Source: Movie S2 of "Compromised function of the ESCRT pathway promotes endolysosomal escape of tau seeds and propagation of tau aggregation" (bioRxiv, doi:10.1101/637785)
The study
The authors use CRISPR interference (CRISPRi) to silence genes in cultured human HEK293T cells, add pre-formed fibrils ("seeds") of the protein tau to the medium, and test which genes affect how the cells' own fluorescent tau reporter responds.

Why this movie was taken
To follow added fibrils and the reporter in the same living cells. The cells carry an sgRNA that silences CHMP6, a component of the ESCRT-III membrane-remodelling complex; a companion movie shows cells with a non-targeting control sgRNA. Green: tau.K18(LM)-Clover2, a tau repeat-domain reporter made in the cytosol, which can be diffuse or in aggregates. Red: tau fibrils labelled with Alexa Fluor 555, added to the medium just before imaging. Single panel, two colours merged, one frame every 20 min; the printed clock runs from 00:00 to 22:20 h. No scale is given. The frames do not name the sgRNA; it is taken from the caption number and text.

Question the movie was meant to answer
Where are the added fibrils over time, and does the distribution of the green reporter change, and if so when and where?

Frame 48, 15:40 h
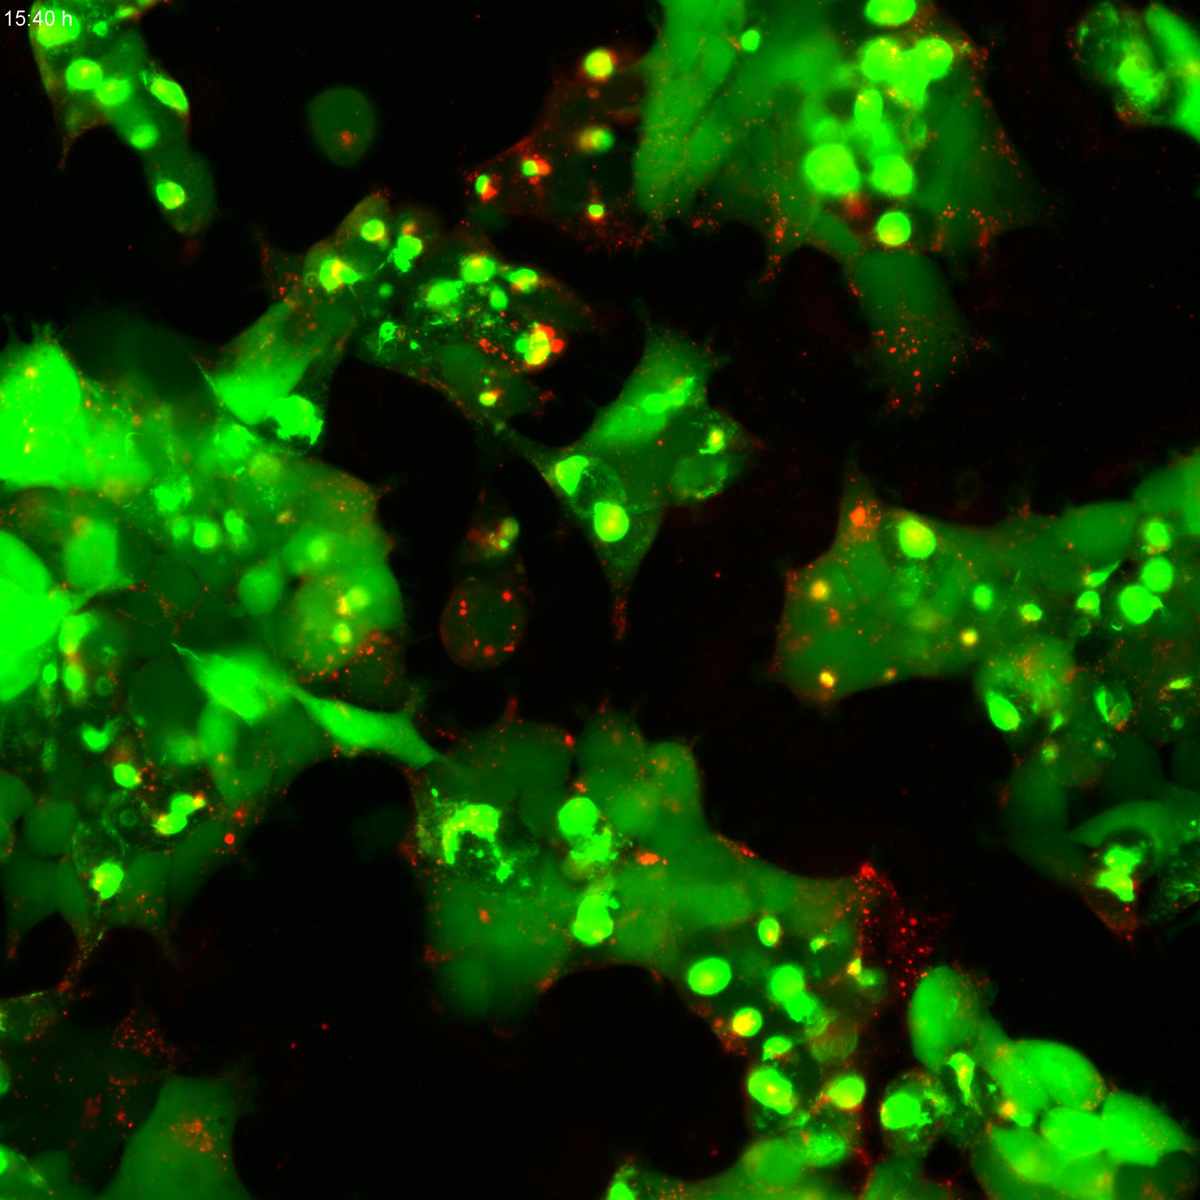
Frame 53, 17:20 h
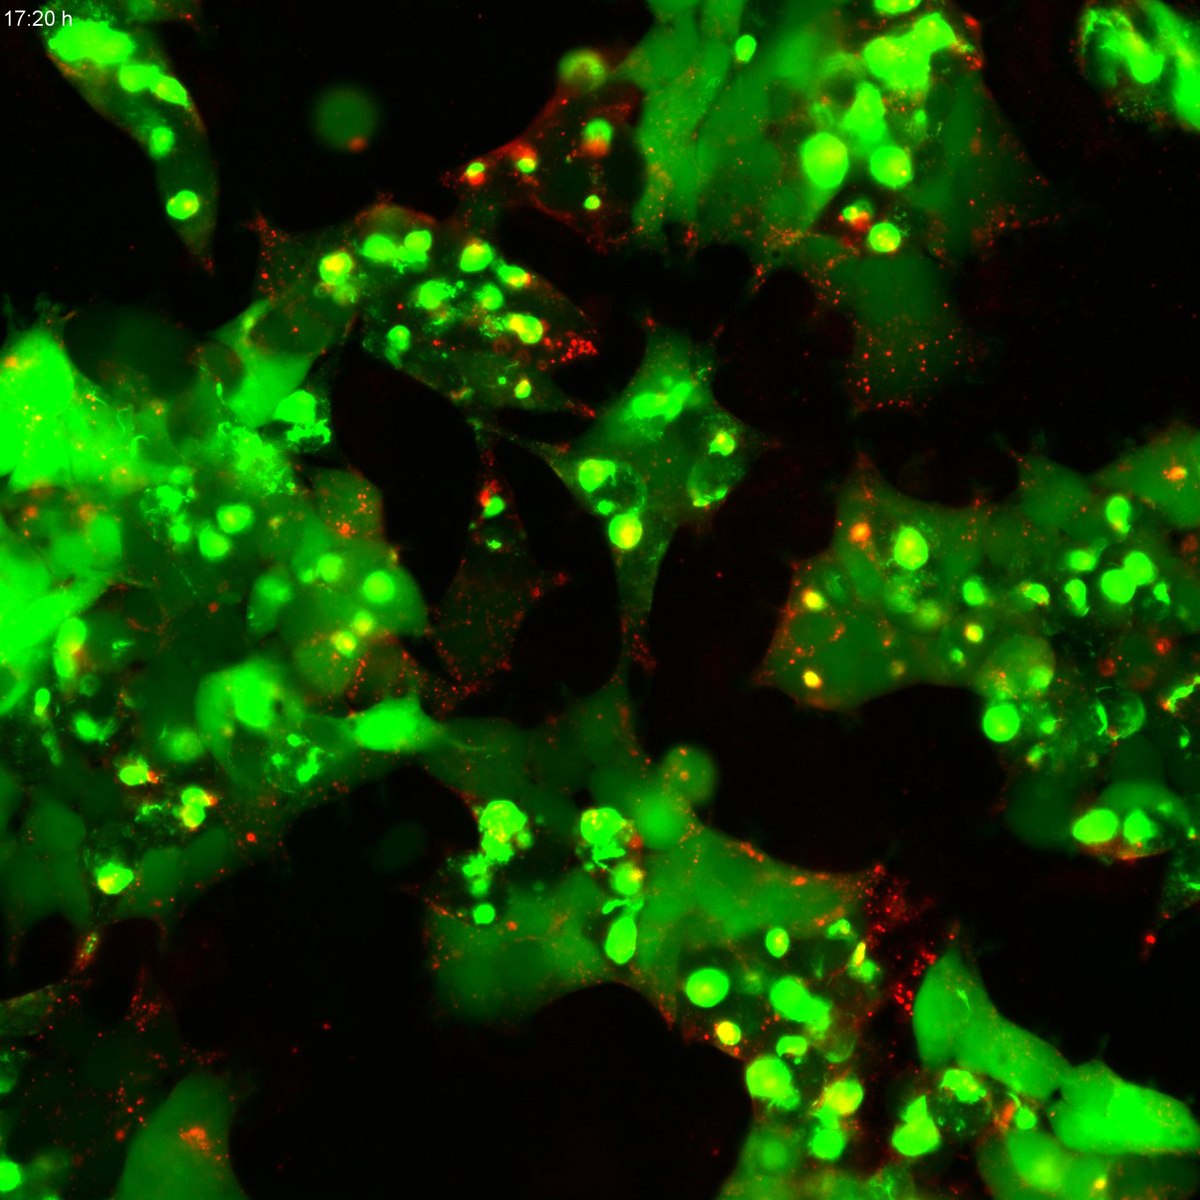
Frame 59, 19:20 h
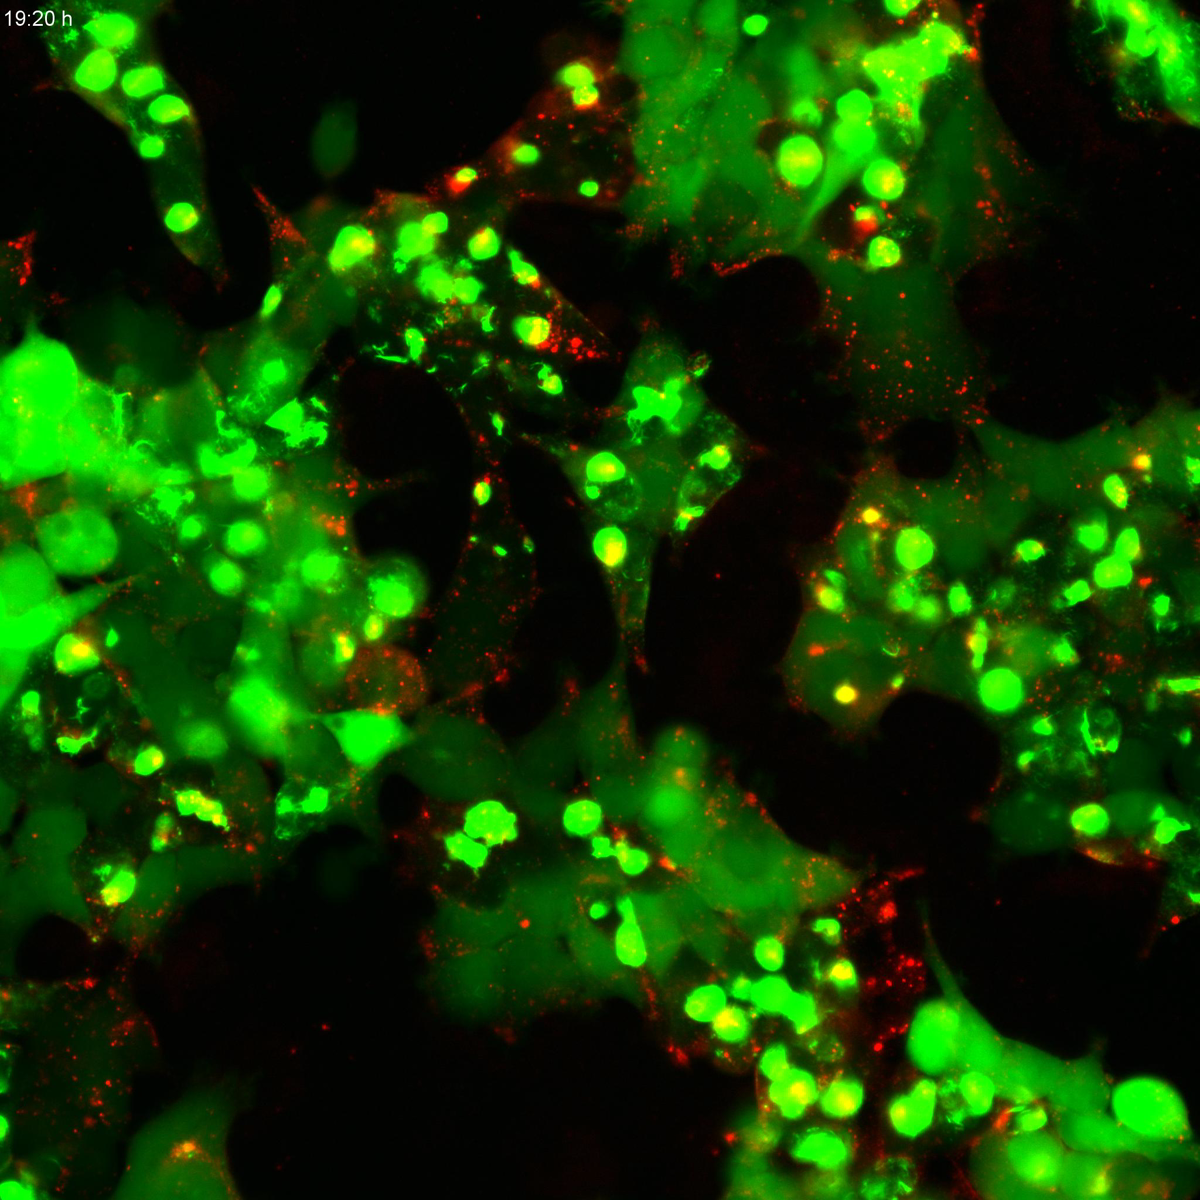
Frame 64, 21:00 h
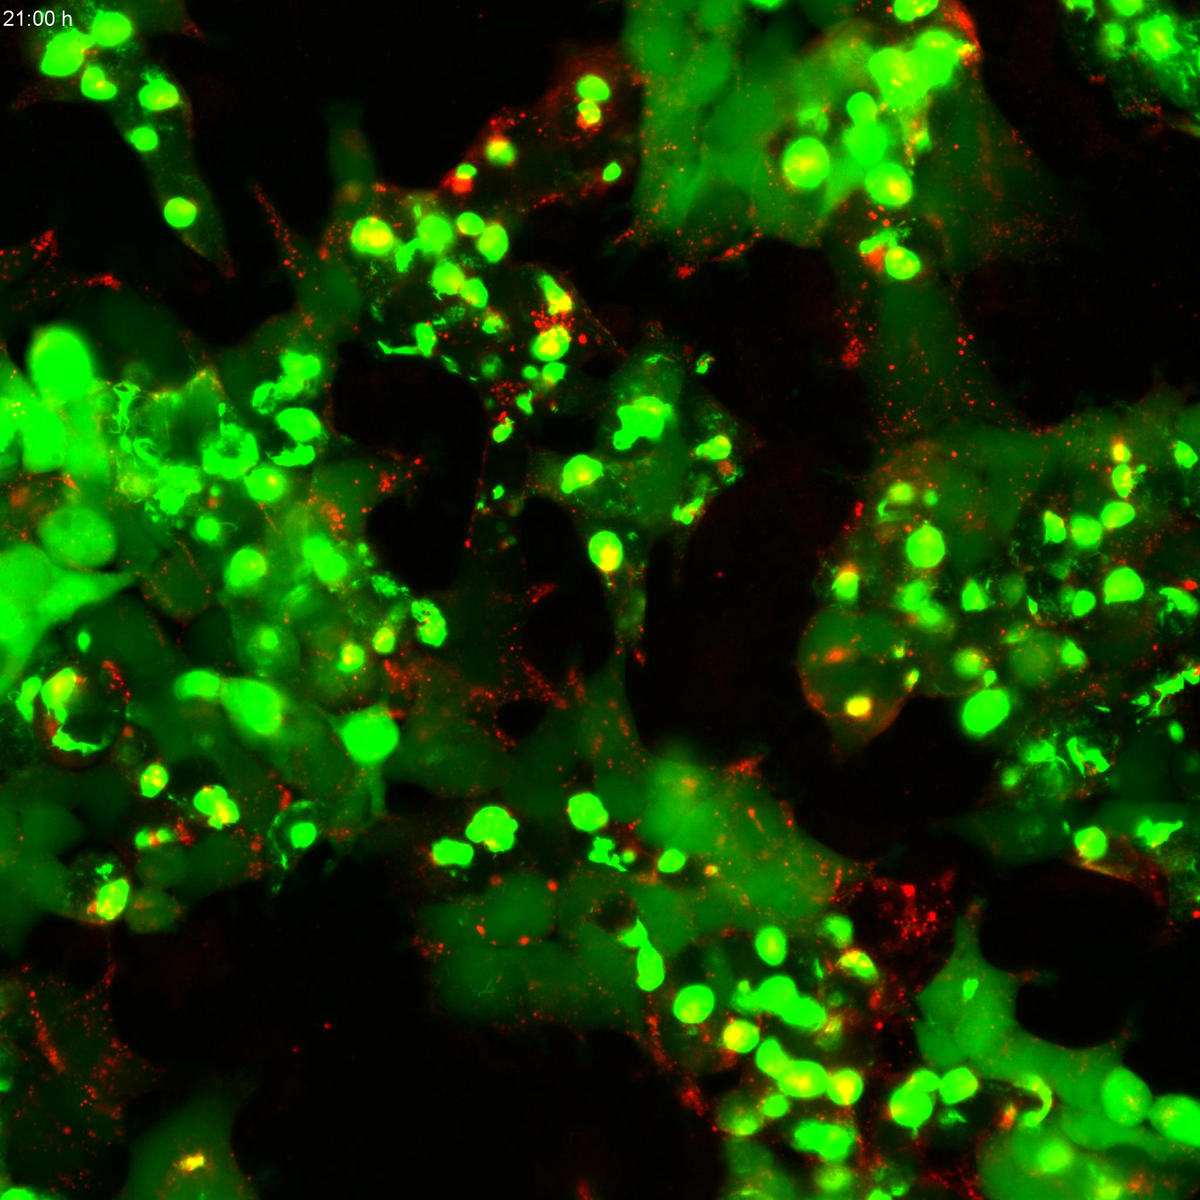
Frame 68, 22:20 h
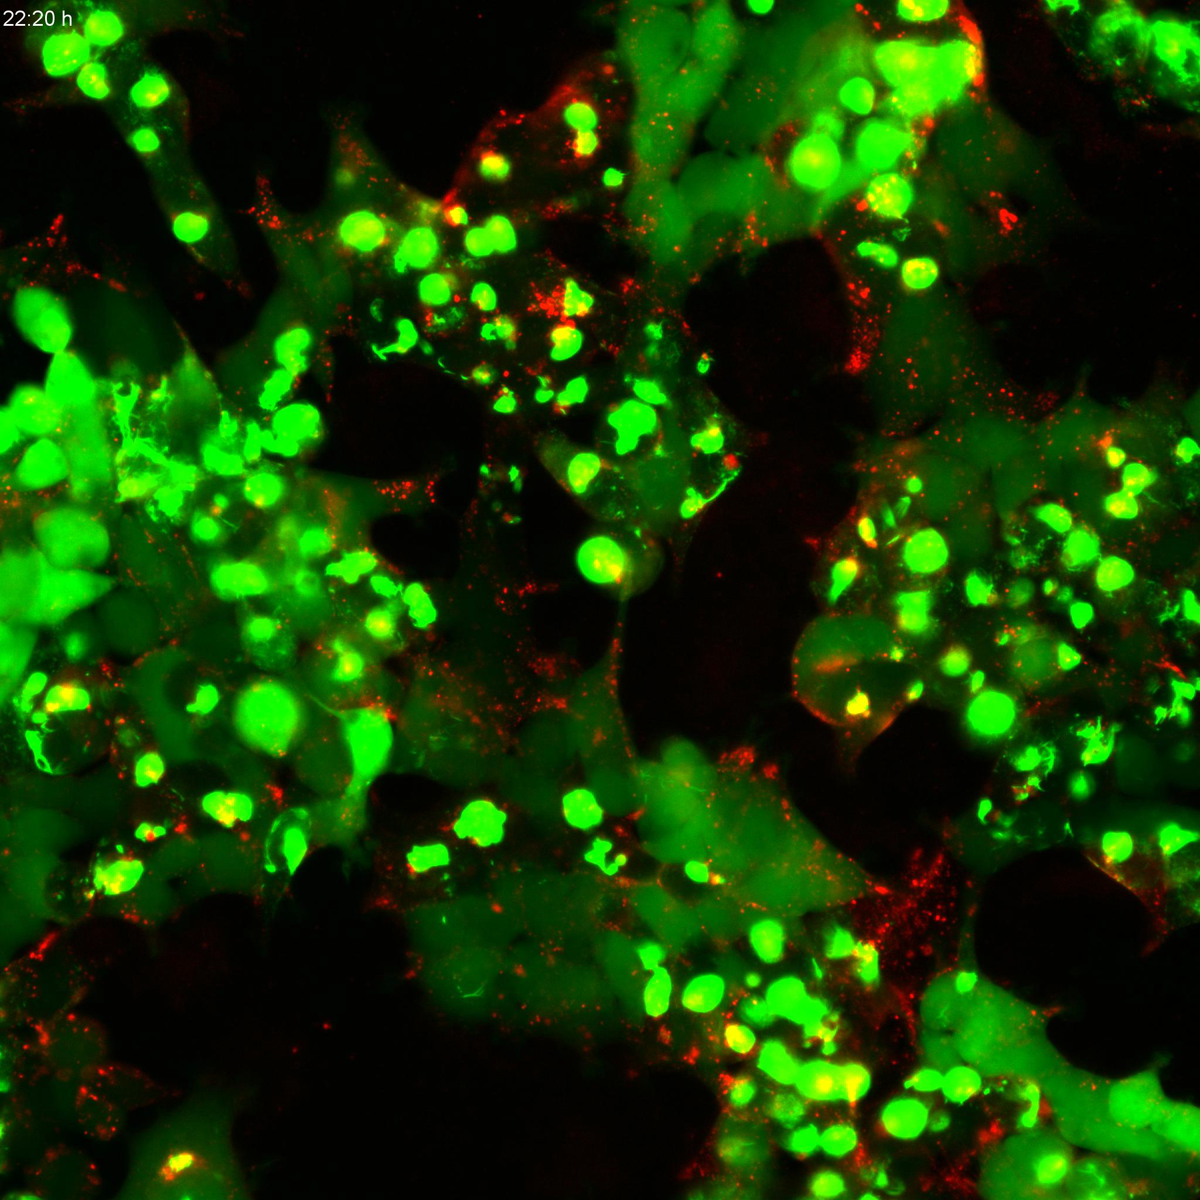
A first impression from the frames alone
Converted tau separates from most of the fibrils in one cell and moves out along a thin process toward a neighbour. Seen: when the lone cell rounds (14:00-15:40 h), its double-positive cluster sits in a separate lobe while reporter-free fibril puncta stay around the body. After re-spreading, compact reporter foci lie in a narrow process and move toward the upper island; small foci remain in the otherwise dark gap late on. Inference: the cell may be leaving its aggregate in a retraction tail, shedding it, or passing it along an intercellular bridge. In other work, tau aggregates have been reported in tunnelling nanotubes. The notes attribute the movement to contraction or migration and do not consider export.

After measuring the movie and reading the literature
Apparent tau export is probably two touching cells
What looked like one cell pushing its tau clump into a thin tube is most likely two touching cells, one carrying the clump and one dividing without it, and the clump moves up only after the thin neck has become a broad extension (one event, no membrane marker).

This is one cell complex in one movie, with no membrane, DNA or actin marker, so cell borders and entry into a neighbour cannot be tested directly.

The first reader saw a lone cell round up with its tau aggregate in a separate lobe, then saw foci travel along a thin process, and wondered about export. The layout and motion are real. In six of six sampled frames every bright reporter pixel is in the upper lobe, while the lower sphere holds reporter-free fibril puncta. The main focus is almost still until frame 58, then moves upward, 106 px in all by frame 68. Drift is about 2 px at most.

One cell is not the best reading. With dim green stretched, the upper lobe has about half the background-corrected diffuse reporter of the sphere, with a sharp border in three of three profiles, and a difference persists after re-spreading. Soluble reporter in one cytoplasm should even out in minutes. The lobe shows a nucleus-like disc before and after the rounding. At frame 51 the sphere becomes two bodies of nearly equal area and green, and the lobe's diffuse green does not rise lastingly. A nearby aggregate-bearing cell touching a bright one shows the same sort of border. So the likely picture is an aggregate-bearing cell against an aggregate-free cell that divides. The lobe also keeps a large share of red signal.

Some measurements speak against this. There is no sharp step at frames 20-34, the pair segments as one body before frame 47, and at looser thresholds the upper daughter joins the lobe at frame 51. Asymmetric inheritance by a single dividing cell, known for aggresomes, therefore remains a real rival.

The thin process fails on timing. While the neck is narrow the focus stays below it; when the focus moves, the connection is at least 33 px wide and the focus about 22 px. A second group follows. This fits elongation and spreading toward the island. The late foci 'in the dark gap' lie in dim cytoplasm. The focus does finish where the island's own process had been, so overlap or entry stays open.

The control movie showed no matching cell, and the other three lack this reporter. The paper uses the movie for aggregation timing, and Figs 3, 4 and S1 do not address the event. Contact-dependent tau transfer through nanotubes is published; this event is not evidence for it.

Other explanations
(1) Asymmetric inheritance, about 15%: one cell divides and one daughter keeps the whole aggregate. For: single outline before frame 47; at frame 51 the upper body joins the lobe at thresholds 20-22. Against: the lobe has its own disc before rounding, stays outside the sphere, and its diffuse green does not rise lastingly after the split. (2) Export or bridge transfer into the island, about 6%. For: A ends at y 402, above where the island's focus C was at frame 57 (y 417), so overlap or entry is possible; A moves further than the dark disc. Against: the bridge is at least 33 px wide, B follows, and no border crossing is visible. (3) Retraction tail or shedding, about 3%: foci stay in dim cytoplasm to the last frame and none is seen to detach. (4) Drift, focus or display artefact, under 1%: drift at most about 2 px; clipped green affects focus brightness, not position.

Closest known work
PMC7721367 (passages read) is nearest: seeded tau repeat-domain aggregates spread by cell contact and are found in tunnelling nanotubes of neuronal lines. Same: seeded fluorescent tau repeat-domain reporter. Differs: transfer demonstrated there; here a broad bridge and no shown recipient. PMC5096005 (passages read): real-time transfer of labelled tau fibrils through nanotubes in CAD cells. Differs: added fibrils, actin marker. PMC1750936 (synopsis read; original PMC1750924 seen only as abstract): one daughter inherits a polyglutamine aggresome. Same as rival 1 in kind; differs in protein. Nothing is left as new in my preferred reading.

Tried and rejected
My earlier wording that the lower cell's puncta become 'larger and fewer' is half withdrawn: peaks >35 number 20-25 at frames 41-44 and 18-21 at frames 45-50, a weak change; bright blobs are larger (median area 9-34 px, then 38-88 px). Whole-sphere green sums before and after the split are not a clean conservation test, because the box and the aggregate halo affect frame 51. An automatic search for the dark disc ran to the window edge and failed; disc positions are by eye. A first neck-width measure spanned gaps and was discarded; in its replacement starred or >80 px values include a touching neighbour. Drift rejected. A search for a cell-line paper on mitotic loss of tau aggregates found none.

